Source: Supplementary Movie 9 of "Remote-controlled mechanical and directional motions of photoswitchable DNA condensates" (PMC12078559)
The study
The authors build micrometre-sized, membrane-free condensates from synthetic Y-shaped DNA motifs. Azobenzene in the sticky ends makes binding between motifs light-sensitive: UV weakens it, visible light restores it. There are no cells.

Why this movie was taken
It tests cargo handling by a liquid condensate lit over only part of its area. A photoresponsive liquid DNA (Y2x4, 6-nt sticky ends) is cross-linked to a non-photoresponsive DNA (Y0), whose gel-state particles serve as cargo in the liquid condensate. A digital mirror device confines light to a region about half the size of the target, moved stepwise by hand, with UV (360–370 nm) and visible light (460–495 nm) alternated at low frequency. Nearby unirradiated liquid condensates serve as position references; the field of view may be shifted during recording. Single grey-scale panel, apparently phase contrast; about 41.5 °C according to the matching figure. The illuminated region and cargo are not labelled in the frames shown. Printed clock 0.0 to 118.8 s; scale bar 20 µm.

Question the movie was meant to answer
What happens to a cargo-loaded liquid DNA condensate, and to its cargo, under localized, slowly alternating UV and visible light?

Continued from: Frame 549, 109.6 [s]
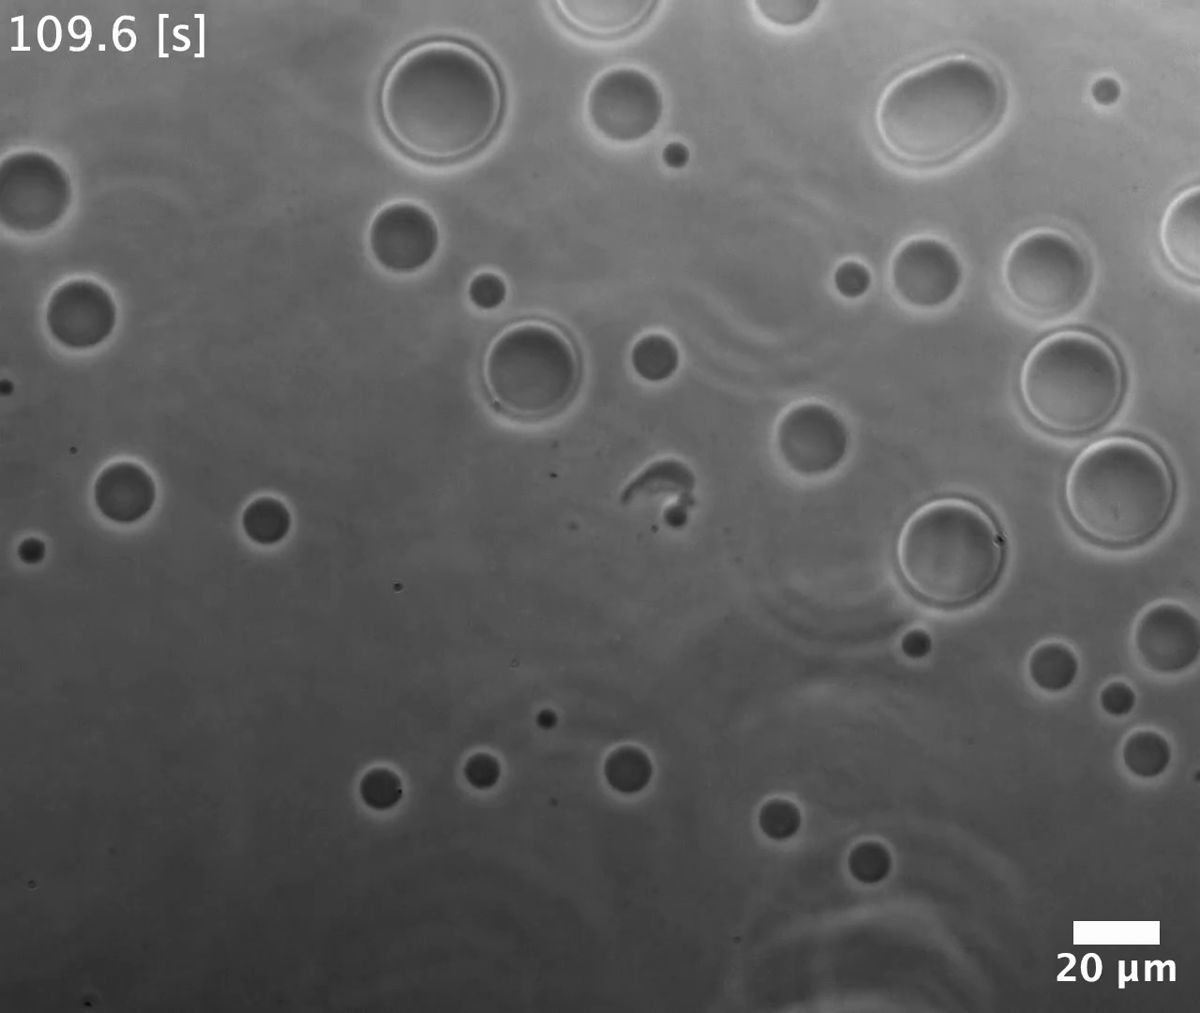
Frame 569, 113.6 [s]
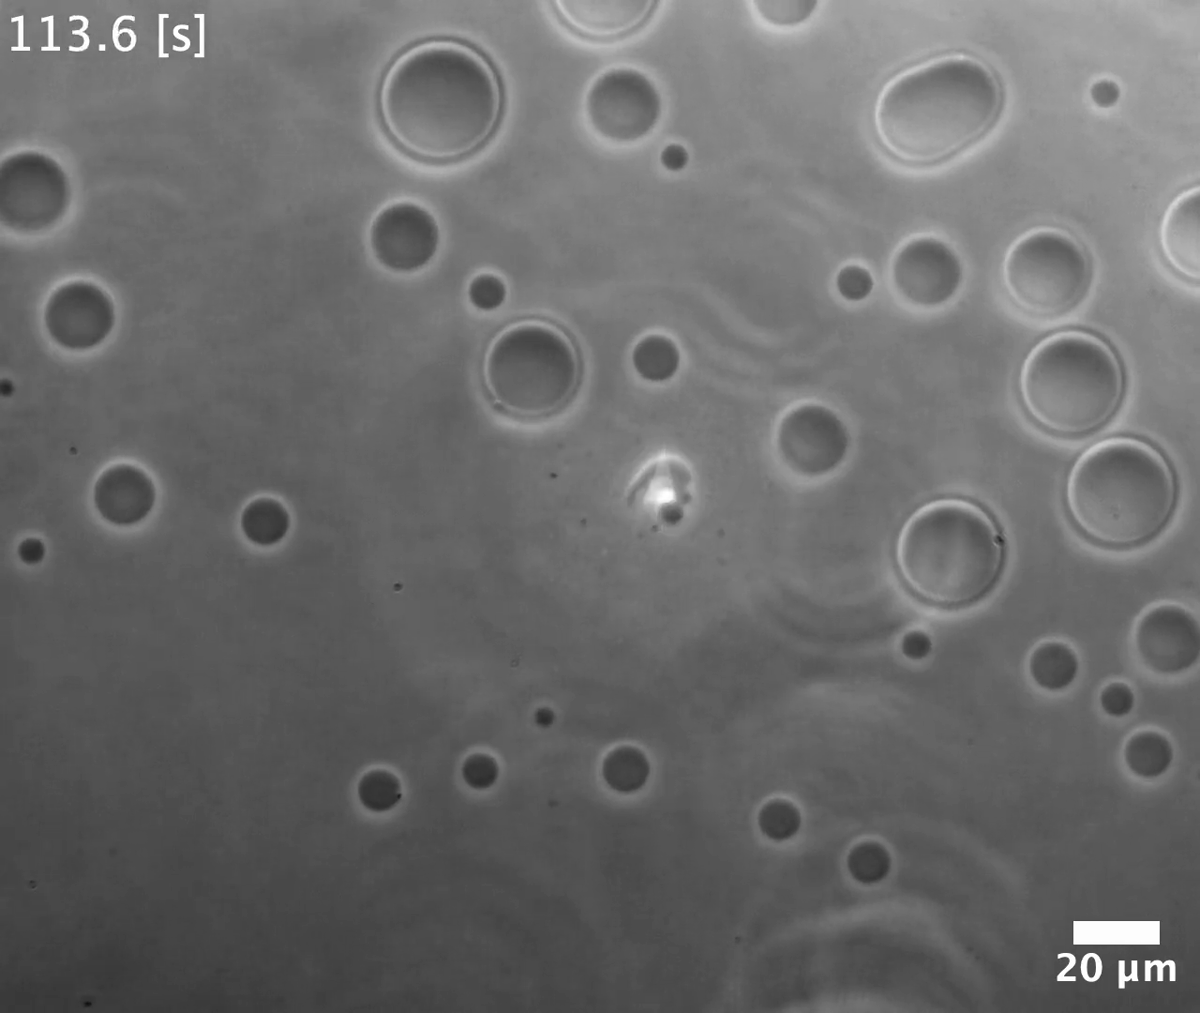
The loaded condensate continues to close around its notch, now probably helped by visible light that returns azobenzenes to trans and strengthens sticky-end pairing. A bright patch covers the notch and the cargo at 110.0–111.6 s, is gone from 112.0 s and is back at 113.6 s, as in earlier pulsed rounds. The span shrinks from about 17–18 to 15–16 µm, mostly by 112.0 s, as the free arm draws in. The recoil is weaker than at 26 or 81 s, probably because the slow retraction had already brought the arms in and little liquid remains to pull.

When the glare lifts, the probable Y0 cargo is still a compact, rounded body at the curled arm's tip. It has moved about 1 µm inward, close to the jitter of nearby droplets, so it is held but not clearly towed or engulfed.

The last patch lies about 6 µm farther forward than the one before it, covering the notch and arc rather than the cargo, and its point reaches the outer edge. The lit region was therefore probably stepped forward between the two pulses. Only a few grains beyond the notch hint at re-condensation.

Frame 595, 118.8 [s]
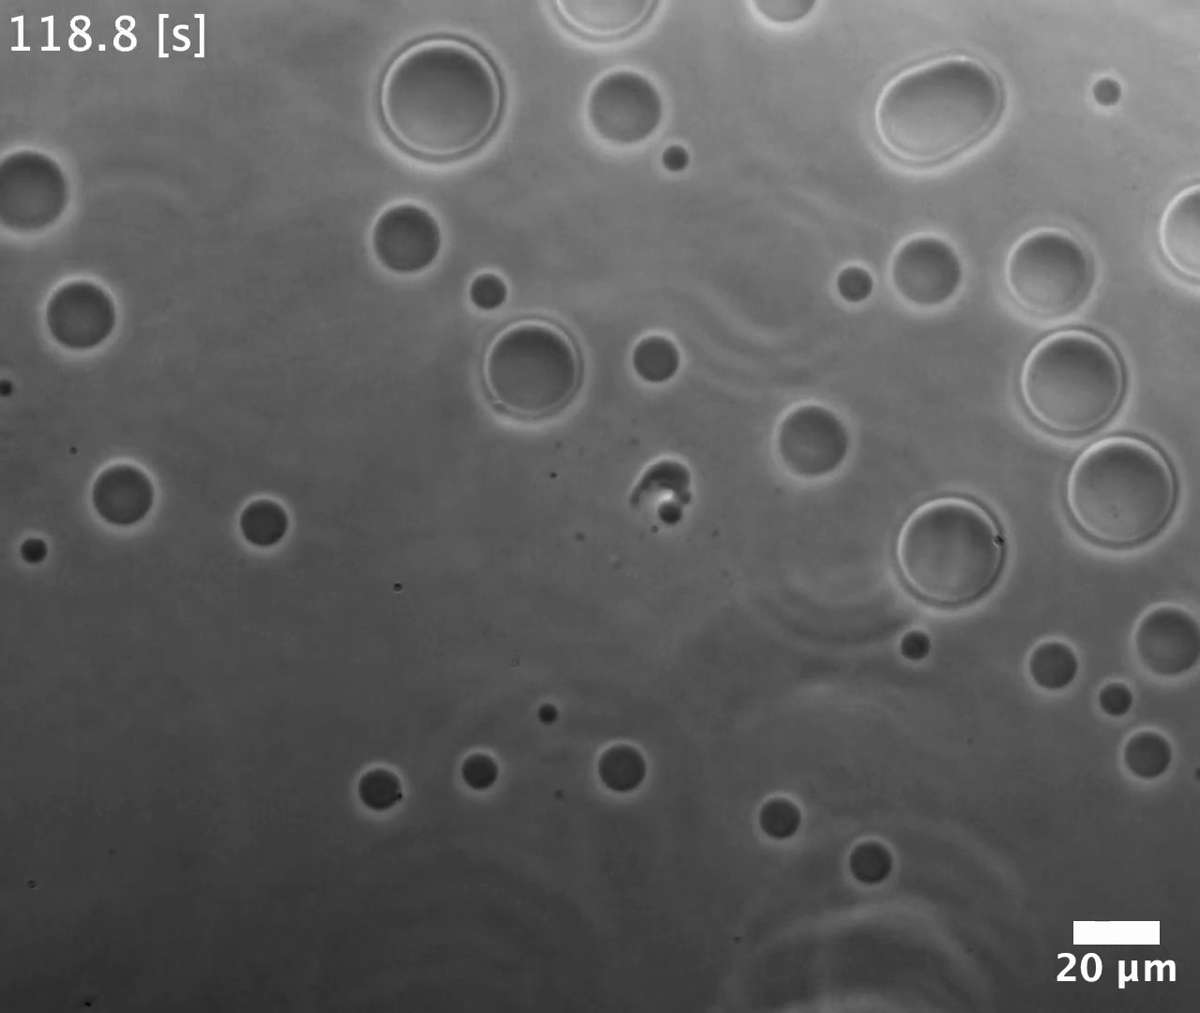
The loaded condensate is settling into a compact hook as the last visible-light pulse probably finishes restoring sticky-end pairing. The bright patch persists to 115.2 s and is gone by 116.0 s, revealing a dark, thicker-looking cap. Its span shrinks only from about 15–16 to 14 µm, with no new erosion, and the notch stays open. Stronger pairing probably makes the liquid too viscous to round quickly, or the attached cargo holds the notch open.

The larger Y0 particle, probably, remains compact and rounded at the notch, touching the liquid and moving less than 1 µm, with a smaller body still beside it on the arm. The cargo is retained rather than re-engulfed, and is not being towed now. A few grains lie around the condensate, suggesting limited re-condensation of dispersed DNA.

Across the movie, the lit liquid advanced stepwise by about 13 µm, spreading forward under probable UV and then pulling in its rear, with cargo dragged along mostly in the later rounds. The cost was most of the original 22 µm droplet, while unlit neighbours showed no comparable loss.

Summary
The Y-shaped DNA motifs form a liquid held together by reversible sticky-end pairing, which azobenzenes make light-sensitive. Under probable UV, pairing weakens: the lit droplet loses DNA on the side where the light enters and, most clearly from about 17 s, spreads away from it. This loosening recurs at about 1–5, 15–20, 38–47, 70–76 and 93–102 s. When UV ends, the liquid retracts slowly; when a bright patch, probably visible light, falls on it (from 26, 59, 81 and 110 s), the retraction is faster. The rear draws in while the outer edge mostly keeps its gain, so the condensate creeps like an inchworm.

Measured against large neighbours, the outer edge advances about 5 µm by 29 s, 7 µm by 61 s, 11–12 µm by 89 s and 13 µm at the end. The probable Y0 cargo stays compact and ends roughly 10 µm along, with most of its net movement after 70 s. The 22 µm droplet shrinks to a 14 µm hook, while unlit neighbours show no comparable loss.

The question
The loaded condensate deforms, partly dissolves and moves directionally, and its cargo is eventually dragged along rather than released or dissolved. Net movement of liquid and cargo is clear from comparing 0.0, 61.2, 88.8 and 118.8 s with the large neighbours, because the cargo's displacement exceeds the few micrometres that small droplets drift. Towing shows best at 76.0–80.8 s and, on a smaller scale, at 26–28 s, when the cargo follows the recoil by about 2.5 µm. That first pull only recovered ground lost under UV: at 29.2 s the liquid had advanced but the cargo had hardly moved on balance, so transport is not automatic.

The light sequence can partly be read from the movie. The field alternates between two brightness levels, with a shadow sweeping across at most changes, as if filters were swapped. At the dim level, slight brightening at 0.4–2.4, 14.4–16.4, 18–20, 70–71.6, 73.6–76 and 92.8–94.4 s coincides with loosening. At the bright level, a wedge-shaped lit patch appears and coincides with fast recoil. The patch moves forward by about 18 µm between 59 and 114 s, so the liquid retreats ahead of an advancing light. The authors' cargo-free movie of the same swimming mode (Supplementary Movie 7) shows the same two brightness levels and weak and strong pulses. Wavelengths are still unmarked, the 38–47 s round and the step at about 100 s lack a clear pulse signal, and there is no single-wavelength control, so the cause remains inferred. The cargo ends attached at the notch, not clearly enclosed, and glare hides it at times.

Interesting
First, grains appear beyond the condensate once visible light has probably fallen on it, within two seconds at 26–28 s and more slowly later (61–67 and 87.6 s), and largely vanish at the next loosening. Supplementary Movie 7 shows a similar cloud of grains after strong pulses without cargo, which argues against Y0 debris. Dispersed motifs may nucleate new condensates faster than they diffuse back to the parent, which would explain the lost mass. I am fairly confident; fluorescent Y2x4 would test it.

Second, the cargo begins inside the droplet but later stays at the liquid's edge. Cross-linking may give partial wetting, enough for towing but not engulfment, although too little liquid or glass contact could also explain it. I am moderately sure about attachment, unsure about its cause. Varying the cross-linker and labelling cargo and liquid separately would help.

Third, the lit liquid recoils within about a second, whereas the notched neighbour loses its notch but is still elongated after two minutes. Residual cis-azobenzene may keep the lit network fluid while tension returns; it should outlast the movie without light, since unmodified azobenzene has a cis half-life of 1.4 days in benzene at 35 °C [PMC9951306]. In other Y-motif droplets, sticky-end design strongly changes fusion speed, mainly through surface tension rather than viscosity near the transition temperature [PMC10044877], so changed tension could matter as much as fluidity. Size or glass pinning could contribute. This is tentative; FRAP after each light phase and passivated glass would test it.

